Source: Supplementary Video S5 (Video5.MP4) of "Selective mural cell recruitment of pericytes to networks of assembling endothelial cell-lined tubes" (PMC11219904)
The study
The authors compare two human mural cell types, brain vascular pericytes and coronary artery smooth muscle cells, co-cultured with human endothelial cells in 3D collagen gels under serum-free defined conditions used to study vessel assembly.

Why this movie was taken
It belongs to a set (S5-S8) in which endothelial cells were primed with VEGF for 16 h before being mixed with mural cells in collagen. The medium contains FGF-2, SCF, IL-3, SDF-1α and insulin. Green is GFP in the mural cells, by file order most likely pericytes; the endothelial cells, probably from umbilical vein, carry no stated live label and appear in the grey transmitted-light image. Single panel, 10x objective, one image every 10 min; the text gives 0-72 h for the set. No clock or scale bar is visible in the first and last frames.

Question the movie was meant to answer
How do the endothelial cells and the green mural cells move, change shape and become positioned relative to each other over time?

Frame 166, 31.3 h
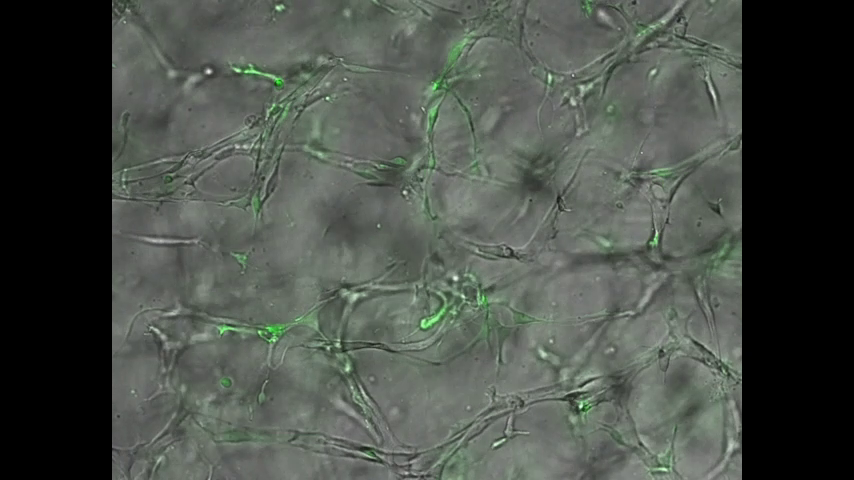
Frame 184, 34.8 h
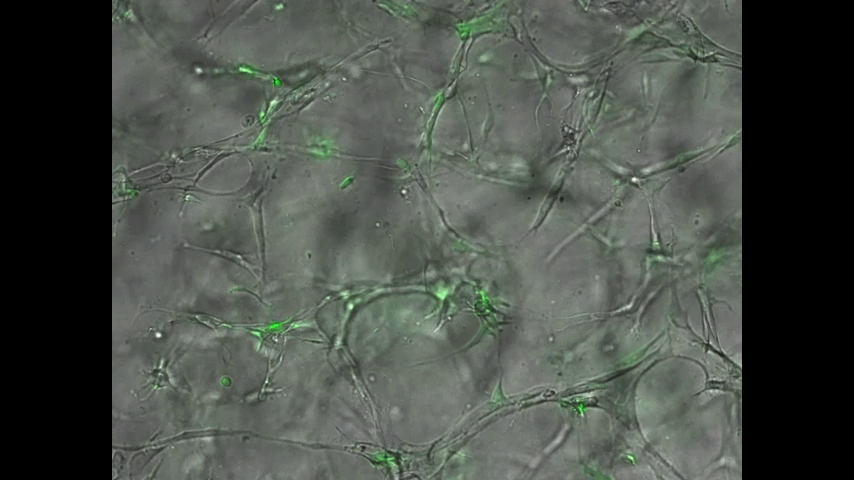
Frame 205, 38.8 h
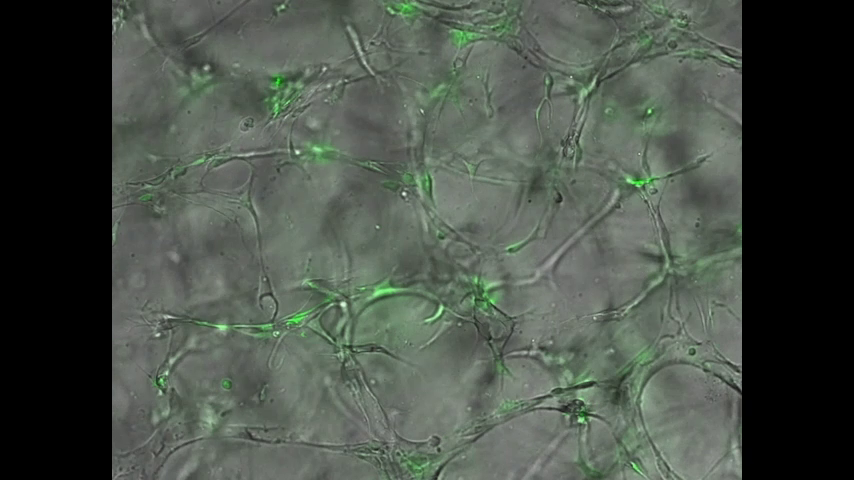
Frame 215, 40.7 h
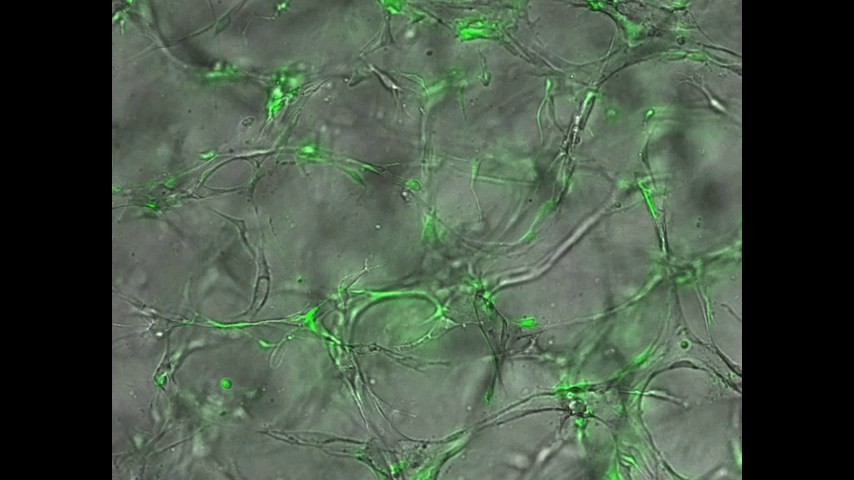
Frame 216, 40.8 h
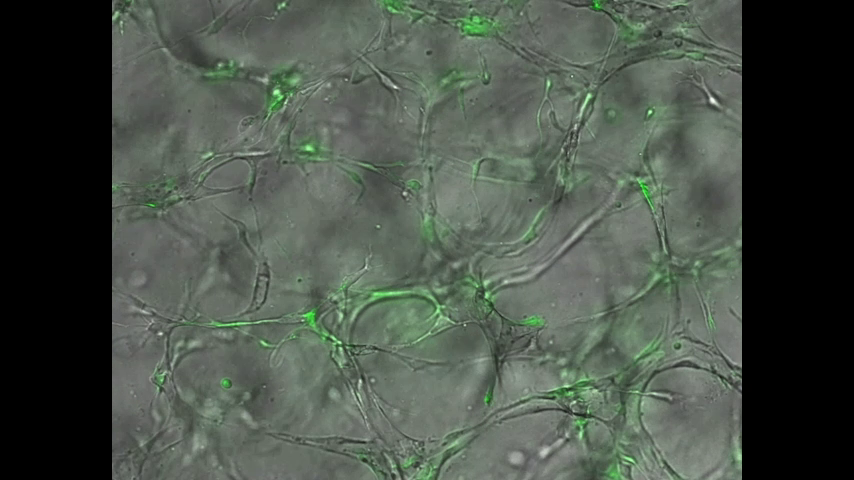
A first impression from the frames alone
A fixed hairpin outline remains where a side branch used to be: possibly an empty matrix tunnel. Seen: at about 31 h a short U-ended branch hangs below the lower-left strand. From about 38.8 h to about 51 h a very thin, faint hairpin remains at nearly the same place with almost the same shape, while live strands around it shift, break and re-form. Known: endothelial cells in 3D collagen digest tunnels and deposit basement membrane there. Inference: the hairpin may be the wall or matrix sleeve of a vacated tunnel, so it could be direct evidence for the tunnel memory that the summary only proposes from regained routes. A quiescent thin cell or a retraction fibre could look similar.

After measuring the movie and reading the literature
Fixed hairpin outline persists where a branch was
In one place in one movie, a faint hairpin outline stayed fixed in the collagen for about a day after cell processes had withdrawn from a side branch; it may be the wall of an emptied tunnel, but nothing in the movie can show that it is empty.

The decisive tests cannot be run: there is no endothelial membrane label, labelled collagen, basement-membrane stain or z-stack for this field. Whether the hairpin is empty, and what it is made of, is therefore untested.

Endothelial cells in collagen clear tunnels as they form tubes, and endothelial cells and pericytes then move in those spaces (review from the same laboratory). Is this faint hairpin such a tunnel after its cells have gone?

The hairpin is real, but it is one structure in one movie. It is plain in single frames and, corrected against a particle lodged in the gel, stands alone in block medians from about frame 201, faintly visible to the end. Its arms hold position with an SD of 0.4-0.5 pixel over about 21 h. Its patch keeps a mean correlation of 0.56 with its own image at f201-210; the median of 46 tiles is 0.10 and one tile, with the fixed particle, does better.

Its history is richer than first described. At about 29-31 h a green mural process filled the left arm and withdrew. From about 32 to 37 h unlabelled beaded processes ran through that arm and beyond the tip, then left; frame-to-frame variation rose from about 4 to 9.9 and dropped to about 2.

Several measurements count against a simple reading. The later outline hardly correlates with the occupied branch (-0.24 to 0.15 before f169); arms moved by up to about 4 pixels and drew together. Uncorrected matching scored no better than blank gel. In a wider scan the patch ranked 210 of 2,494, behind mostly specks and blurred background, so being fixed is not special to it. After about f300-320 the arms are near noise.

I still favour a vacated tunnel or matrix sleeve, at about 65%, over an inert thin cell remnant (27%), because of its immobility, blind rounded end and occupied past. A second double-walled track in the same movie stays fixed after a cell passes; another candidate was rejected. Of four other movies, none has a confirmed case and one has an unproven candidate; the search was too weak to show absence.

'Tunnel memory' is not supported: no sustained re-entry was seen after frame 201 in sampled frames. The source paper's text and Figures 1, 4, 5 and 8 do not show vacated tunnels. Tunnels and empty sleeves are known; the primary 2009 papers were unavailable. What remains is one live example of a known kind.

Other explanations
1. Thin, inert endothelial process or membrane remnant left behind (about 27%). For: endothelial cells have no live label; arms are only a few px wide; contrast fades; pattern differs from the earlier branch. Against: no tip motion or shape change over about 21 h, no visible nucleus, rounded blind end. Not excluded.
2. Out-of-focus structure, gel fibre or debris (about 6%). For: as fixed as debris. Against: sharp lines at a place earlier occupied by live processes.
3. Stabilisation or compression artefact (about 2%). The authors stabilised the movie, but the outline moves with the particle.
Hollow tunnel versus matrix sleeve cannot be separated and both sit in the lead explanation.

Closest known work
Nearest opened: PMC9441561 (same laboratory's review): tunnels are matrix-free spaces made by MT1-MMP; endothelial cells and tubes then migrate and remodel in them without MT1-MMP, and pericytes move in them. Left as new: only a live example of one apparently emptied branch track keeping its outline. PMC3877341 (opened): tunnels in fixed fibrin cultures, occupied by both cell types. PMC6863948 (opened): acellular collagen IV sleeves in cornea, not reused after 30 days. PMC11560913 (opened): only cites the tunnel paper. PMC9110550 (abstract only): engineered collagen channels for tumour cells. PMC2714200 and PMC2788982, the primary 2009 tunnel and pericyte papers: tried, not openly available, so they may already show empty tunnels.

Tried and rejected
Raw template matching: hairpin no better than blank gel; replaced by fiducial-corrected block medians. Persistence map: missed the known hairpin, void. Candidate at (234,42): mobile branched end, not counted. 'Tunnel memory' is not supported: 0 sustained re-entries seen after f201, judged from every sixth frame and block medians, not from every frame; a brief disturbance near f225 in the kymograph was not followed up.

